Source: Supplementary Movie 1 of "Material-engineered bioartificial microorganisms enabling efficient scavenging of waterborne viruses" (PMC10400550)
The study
The authors feed Paramecium caudatum, a single-celled free-living ciliate, with antibody-coated Fe3O4 magnetic nanoparticles that are taken up into its food vacuoles. They test how the loaded cells behave and what they do with viruses in water.

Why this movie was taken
It is the untreated control for the movement tests. It shows natural cells, labelled "Para" in the frames, that were not fed nanoparticles; a separate movie shows the nanoparticle-fed cells. The view is a single panel of many cells in liquid under transmitted light, with a yellow-brown background and dark corners. No fluorescent marker is described for this movie, so colour carries no information. Cells at different depths can be in or out of focus. The microscope, magnification, exact medium, frame interval and playback speed are not stated for this movie, and no clock or scale bar is seen in the frames supplied. About half of the file's frames are repeats.

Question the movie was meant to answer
How do unmodified cells move, in speed and direction, as a baseline for comparison with nanoparticle-fed cells?

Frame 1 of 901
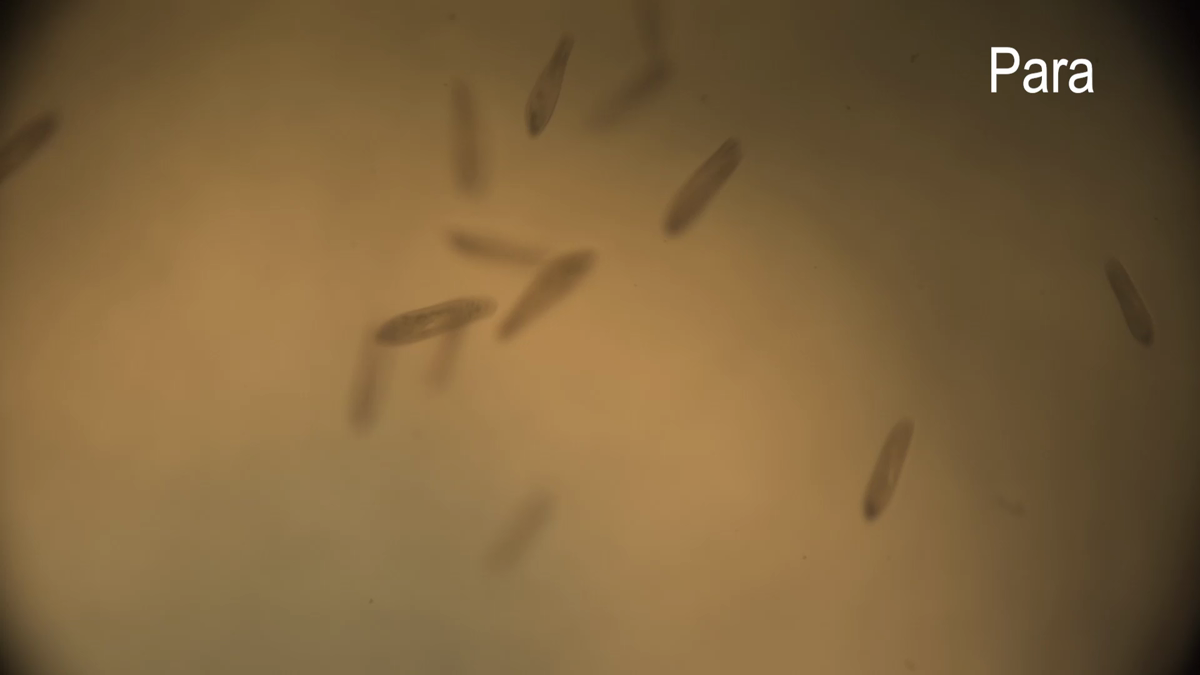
Each Paramecium caudatum here is a single cell, typically 0.2–0.3 mm long, that both swims and feeds with its cilia. From other work, thousands of cilia beat in metachronal waves, obliquely toward the rear, so the cell moves forward while rolling along a left-handed helix. Membrane voltage sets the steering: depolarisation opens ciliary Ca2+ channels, the beat reverses and the cell backs up before leaving on a new heading, while hyperpolarisation speeds forward swimming. Oral cilia sweep particles into the gullet, where they are packed into food vacuoles, the route by which nanoparticles enter in the fed cells. These unfed cells supply the baseline for speed and heading, before any magnetic cargo adds load or a handle for a field.

At this moment roughly a dozen cells keep the slender, intact shape of healthy swimmers. Their long axes point in many directions, so the population shows no obvious common alignment, and sharp cells beside blurred ones show that they occupy different depths and can swim in three dimensions. The sharpest cell has granular cytoplasm and a pale mid-body region, possibly the oral groove or a vacuole; the darker tip on some cells is probably cytoplasmic crystals or dense inclusions. One frame cannot reveal speed or which end leads.

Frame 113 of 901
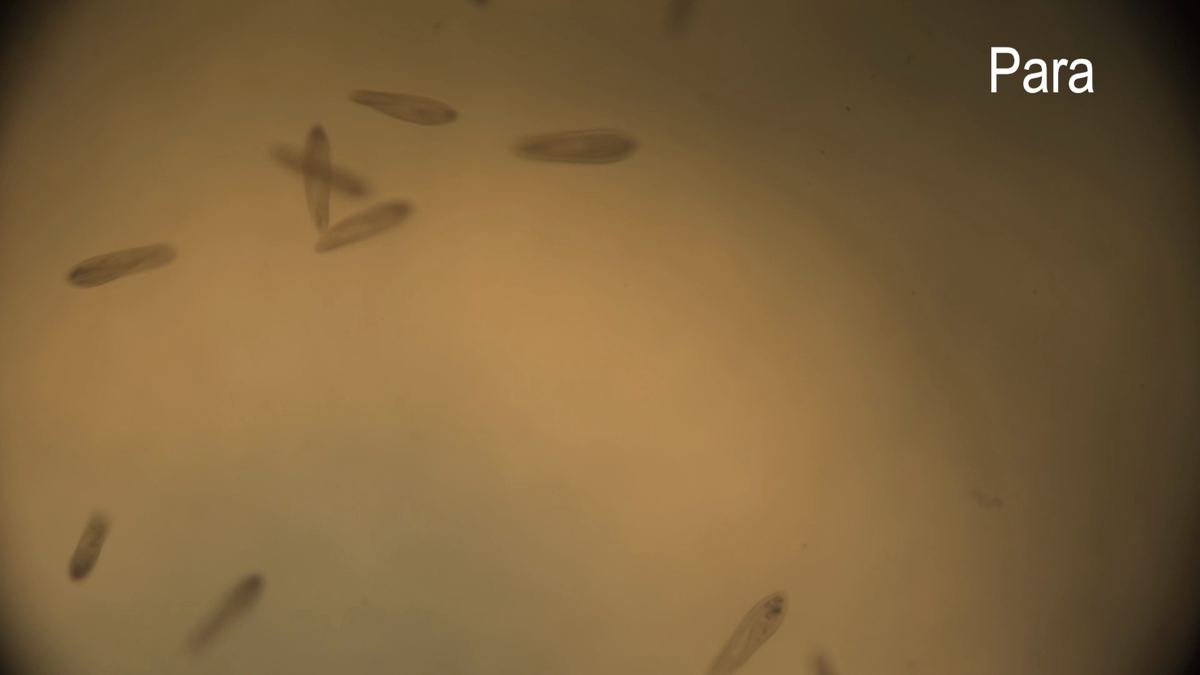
The cells are swimming actively, replacing one another across the field, while a fleck of debris drifts only slightly, so bulk flow is an unlikely main cause. The best-followed cell, from the upper centre to the lower left, keeps its long axis nearly constant and travels along it, covering about one body length every nine to eleven frames. That fits ciliary thrust with the membrane near rest and little Ca2+ entry. Its darker tip trails, suggesting that it marks the rear; crystals could make it dark, though that is still a guess.

Other cells already break their runs with avoiding reactions. A right-hand cell runs up, stalls, swings its front to the right, backs about a third of a body length and then swings through upright to run off to the upper left. A sharp cell below the centre stops its lower-left run, backs about half a length, shortens as it tips in depth and re-extends toward the lower right. A third backs slightly less and swings from lower right to lower left. In each, the darker end leads the backing and moves little in the pivot, as expected if Ca2+ enters the cilia, reverses their beat and is then cleared. Headings remain varied. Without a time base, absolute speed is unknown.

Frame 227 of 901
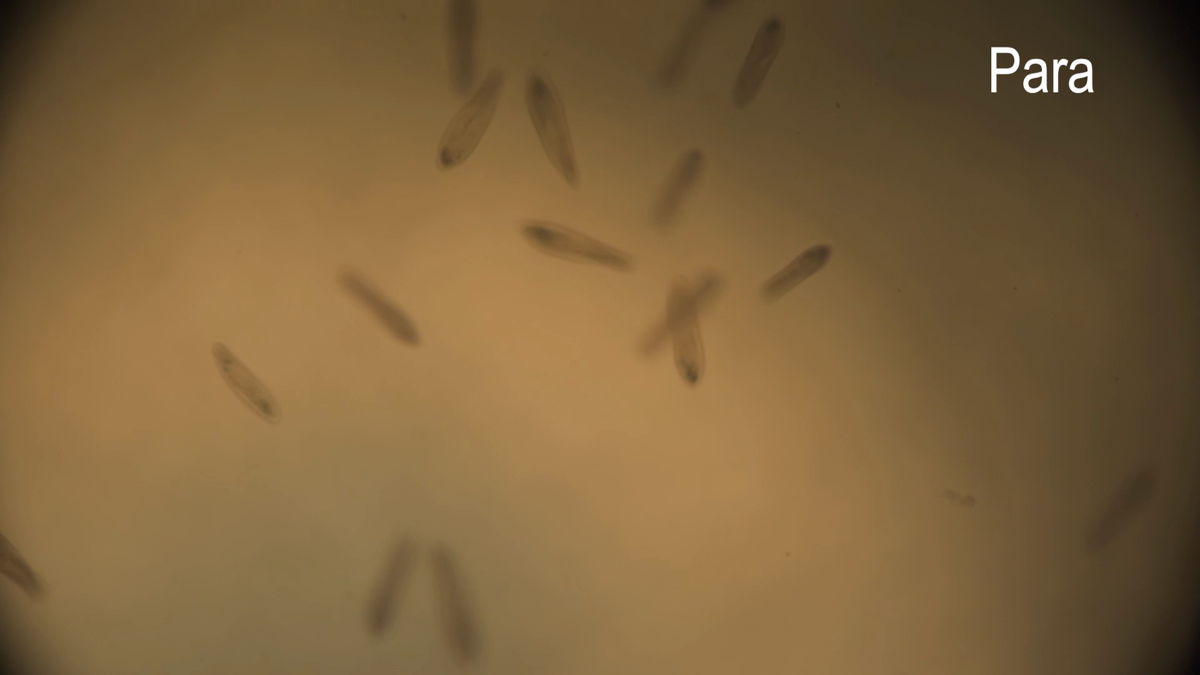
The cells combine sustained forward runs with avoiding reactions. One cell near the left edge travels from the bottom to the top of the field, covering about one body length every eleven frames with little change of heading or pace, as expected of a stable rearward power stroke and a membrane near rest. Another runs from lower left toward the upper right, darker tip trailing as in the first, then blurs, shortens and re-extends end for end, so it turns through the focal axis.

Two more cells show the reversal itself. One left of the upper centre backs more than half a body length toward its dark tip, shortens, swings its front from left through down to the lower right, and runs off that way. A cell right of centre later backs about half a length, then swings its front from lower right to upward around a slow-moving rear. Brief Ca2+ entry that reverses the cilia, followed by clearance, would explain both. The dark tip trails in runs and leads in these short slips, which strengthens its reading as the rear.

More cells now occupy the field than before, and headings stay mixed. Crossing paths could explain the changing crowd; attraction to a chemical cue is possible but not shown.

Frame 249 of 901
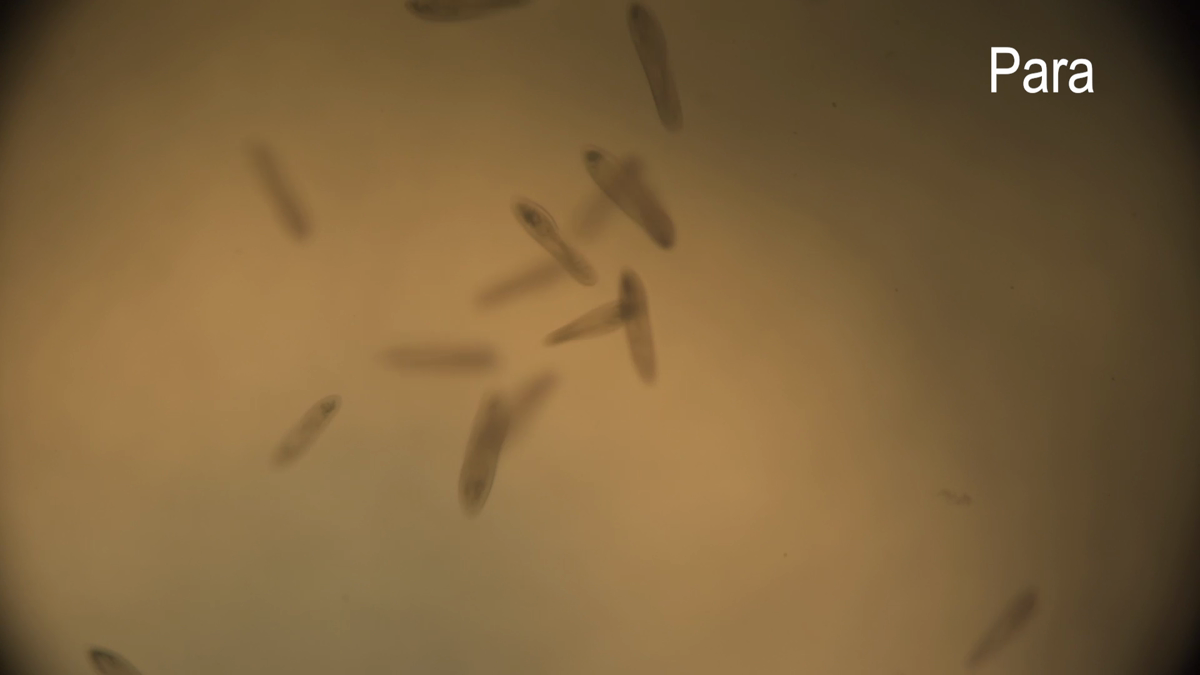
Some cells again interrupt their runs with avoiding reactions. The small, sharp cell left of the main group slips back toward its darker tip by somewhat less than a body length. It swings its axis by roughly a right angle, ending with its paler front toward the lower left. This fits a brief depolarisation: Ca2+ enters the cilia and reverses their beat, then forward beating returns as Ca2+ is cleared. No neighbour touches it, so the trigger may be spontaneous.

A cell entering the central crowd also probably advances, backs up and reorients; overlap makes its track less certain. A bump could open anterior mechanosensitive Ca2+ channels, but contact is unproven.

Near the top, another cell turns through a broad arc without clear backing, then speeds up. Others run straight through the crossing, covering about two body lengths. The control baseline therefore includes both sustained runs and turns.

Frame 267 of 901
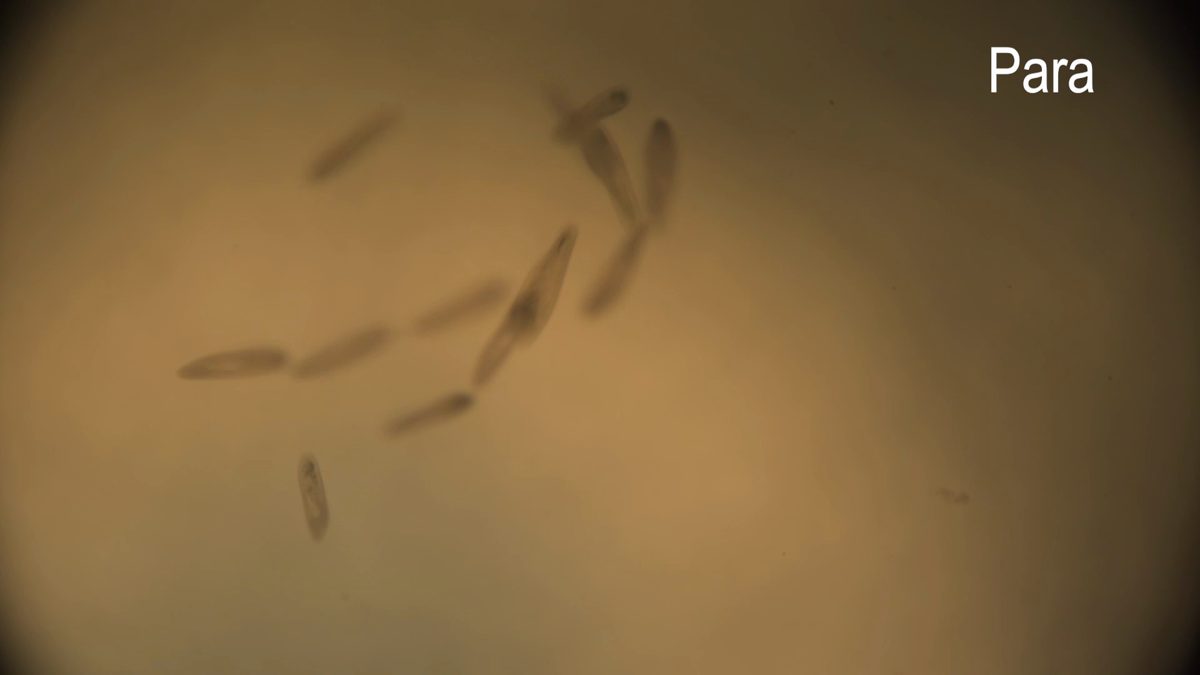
Several cells are at different stages of the avoiding reaction, while others run straight past. The clearest is an upright cell in the central crowd: it edges forward, stalls, then travels toward its darker end by more than a body length, with little change of axis. If that end is the rear, this is backward swimming, consistent with sustained ciliary reversal while Ca2+ stays raised. A cell above it backs up less and swings through roughly a right angle.

Two more cells show the reorienting stage: a blurred cell at upper left and a sharp central one pivot about one end. The central cell keeps its dark rear nearly fixed, then runs toward the lower left, probably as Ca2+ is cleared. The small cell that turned earlier now swings further and creeps forward, as expected in recovery.

Meanwhile, three blurred cells run leftward or down-left, the leader coming into focus. Other cells cross without obvious deflection, probably at different depths, so proximity alone does not trigger a turn.

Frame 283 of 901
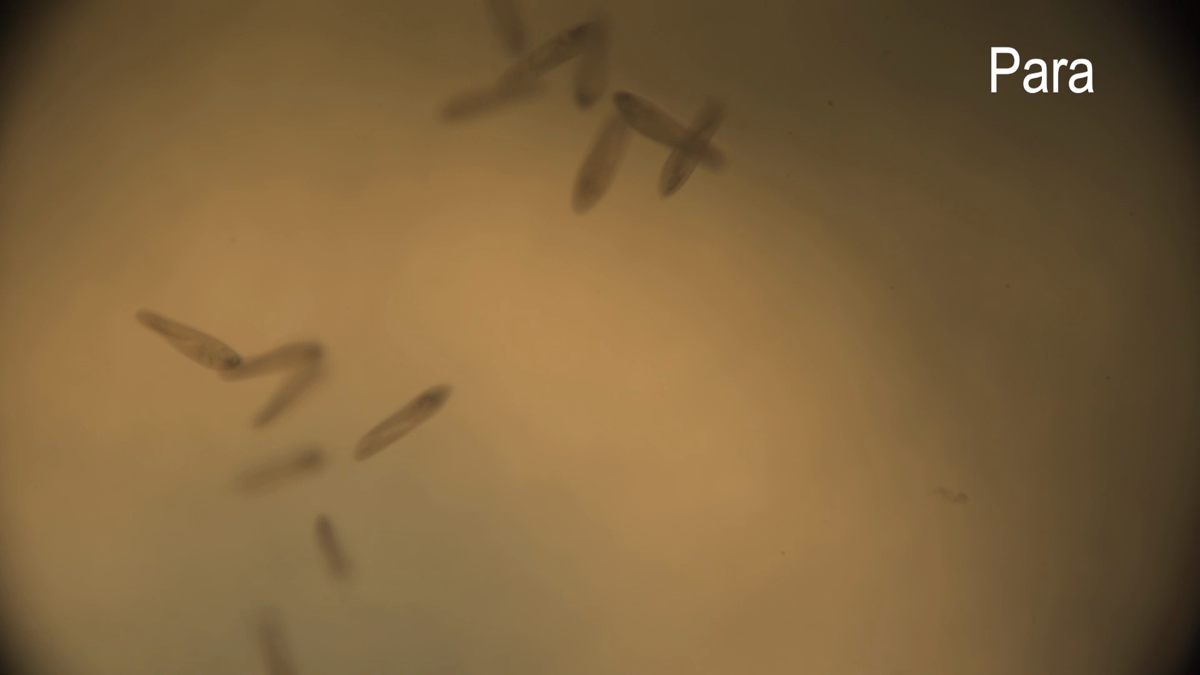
Several cells now pass from the turning stage of the avoiding reaction back to forward swimming, as expected when the membrane repolarises and ciliary Ca2+ falls. An upright cell in the upper crowd pivots by more than 50°, its dark rear moving little while its pale front swings outward. Above it, another cell briefly looks short and round, then lengthens with its dark tip reversed toward the crowd, so it probably tipped through the focal axis as it turned.

Recovery is clearer elsewhere. The blurred upper-left cell that had pivoted now runs about a body length rightward, and the central cell runs a similar distance lower-left, dark rear trailing. The leftmost cell only creeps forward while veering upward.

One broad, sharp cell runs about a body length upward, narrower end first, its wider, darker end trailing. This is probably forward swimming, since the rear is the larger end in Paramecium (PMC8208649). Recovery is therefore not synchronised, which argues against a shared stimulus.

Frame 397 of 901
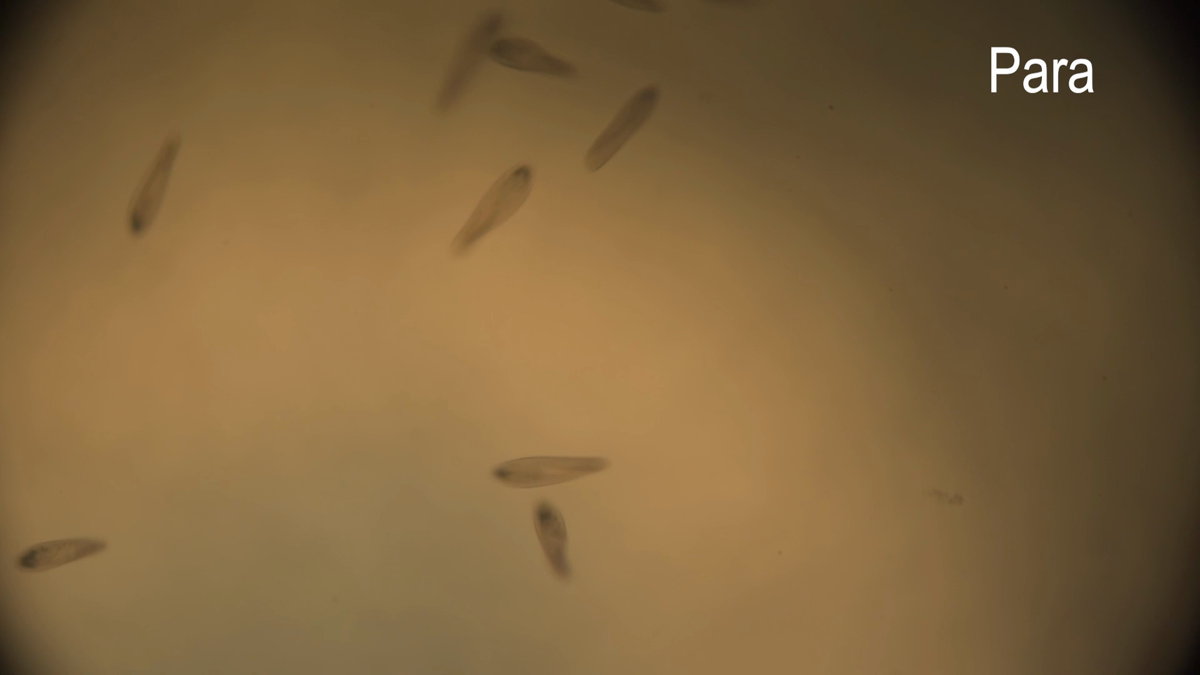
Repeated ciliary reversal now shows in single cells while neighbours cruise. The central cell that had been running lower-left backs more than a body length toward its dark rear while its axis steepens. It swings through the focal axis to face the upper right, backs about another length, swings round to the lower left and runs again, then backs a third time and swings toward the lower right. No neighbour overlaps it as each reversal starts, so repeated Ca2+ entry without contact is likely, though its cause is not shown.

A cell near the left side stops a leftward run, slips back slightly and swings its front through down to the right, shortening as it tips. It then gathers pace until it covers about one body length in eleven frames. This acceleration probably reflects recovery of a fully rearward beat as Ca2+ is cleared, though leaving a tilted course would also lengthen its projected step. Another cell near the left edge curves upward in a steady run. In both runs the dark tip trails.

Two neighbouring cells run up to join the upper crowd, which thins, re-forms and finally spreads out. That turnover favours crossing traffic over stable aggregation, although a weak attractant remains possible.

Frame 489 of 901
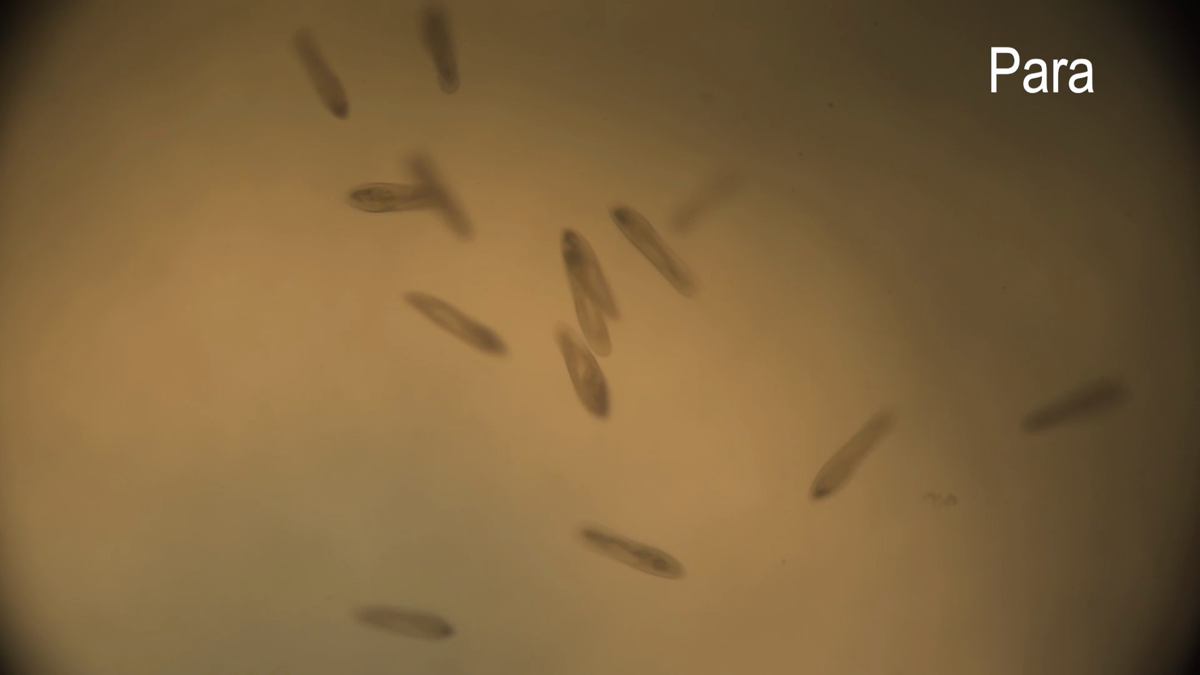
Runs and reorientations continue side by side, and one cell shows that an avoiding reaction need not produce a lasting change of course. The cell right of centre, swimming rightward with its dark rear trailing, stalls and swings its front toward the upper right while its rear hardly moves. It then swings back and resumes its rightward run for more than a body length. This fits weak or partial ciliary reversal, with thrust recovering as Ca2+ is cleared. At the end of that run it stalls again, and this time backs about half a body length as its front swings to the upper right, so reversal is now clear.

Two neighbours running lower-left both reverse after their paths overlap. One backs about a body length toward its dark rear while its front drops to straight down; the other backs about half as far. Both then swing through left to face upward. A bump is possible, but they could differ in depth. Meanwhile another cell runs straight from below into the upper crowd, showing that its cilia keep beating rearward there.

More cells gather in the upper and central field, where one incoming cell nearly stops. Frequent turning could slow dispersal locally, but chance arrivals remain possible, and headings stay mixed.

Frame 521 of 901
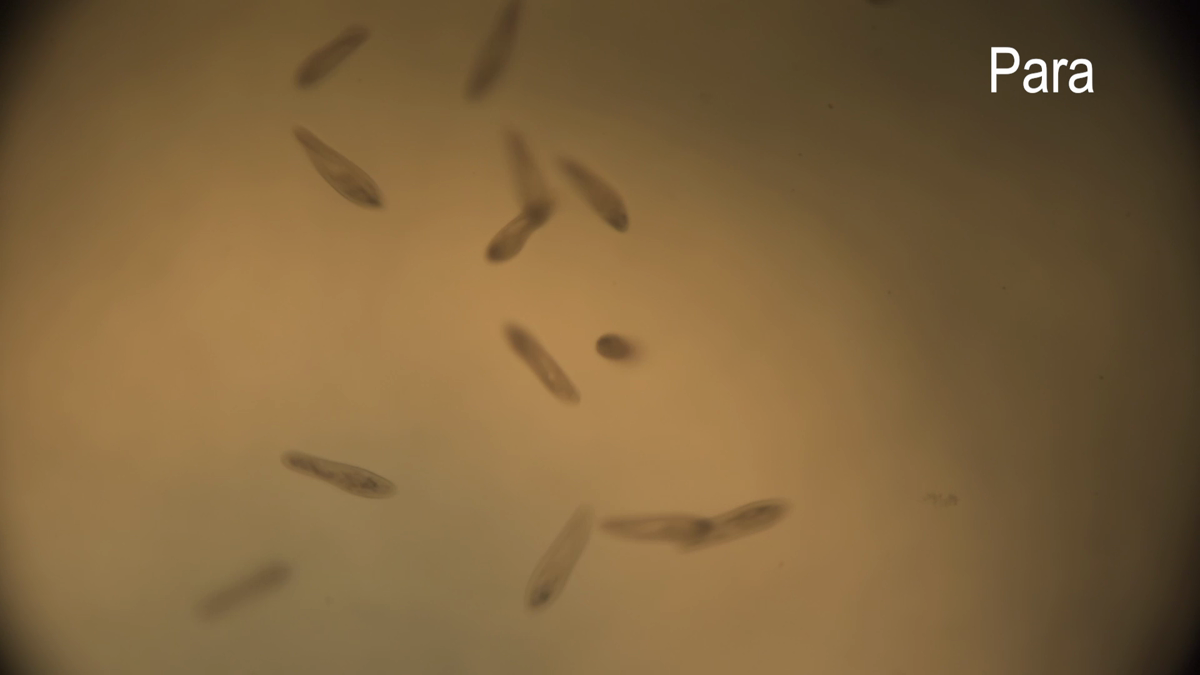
Avoiding reactions now cluster in the upper crowd, while most cells below keep forward thrust. One cell left of the crowd backs about half a body length toward its dark rear, then its front swings progressively through roughly 180°, ending toward the lower right with little net travel. This fits strong Ca2+-driven ciliary reversal followed by a prolonged phase of uneven beating. Another crowd cell shortens to a round outline and re-extends with its dark end reversed, so it turns through the focal axis.

The lone right-hand cell completes the sequence: it slips toward its rear, swings its front from upper right to left, then runs about a body length leftward, suggesting Ca2+ clearance. Its isolation makes contact an unlikely trigger.

Meanwhile, a crowd cell escapes to the upper left and others cruise straight. One crossing from the right covers about a body length every eleven frames, much like earlier straight runners, so the cruising beat looks steady. Local turning could retain cells in the crowd, but no cue is shown.

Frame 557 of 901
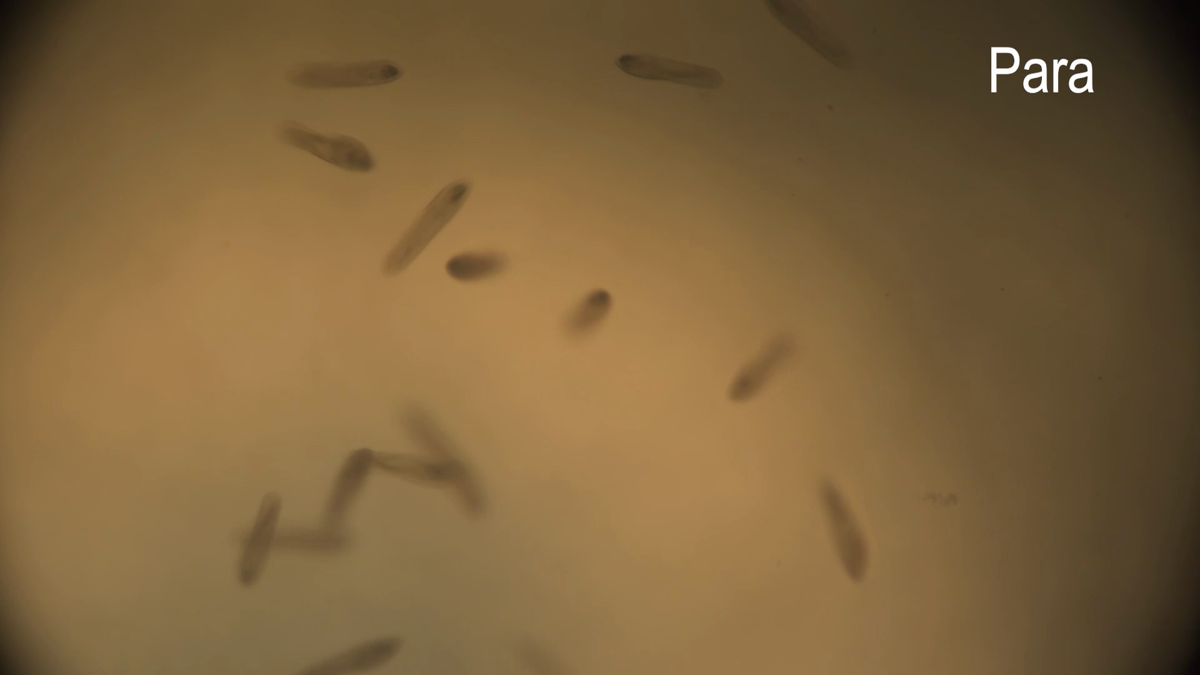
The upper crowd is breaking up as individual cells recover forward swimming, though some remain caught in turning. The upright central cell swings its pale front from lower right to lower left around a nearly stationary dark rear, then runs that way, as expected when ciliary Ca2+ falls and the rearward beat returns. Another cell curves through roughly a right angle without clear backing.

By contrast, the neighbour that earlier turned end over end keeps rotating, shortening to a round outline and re-extending with almost no net travel. Its beat is probably still uneven.

New reactions begin independently. The left-hand cell advances to the upper left, then backs most of a body length toward its dark rear without turning, so reversal can precede the pivot. The cell below it slips back, tips through the focal axis and reorients.

Steady swimmers pass straight across, some covering about three body lengths. As the upper group thins, a looser one forms at lower left, favouring crossing traffic plus turning delays over one fixed attractant.

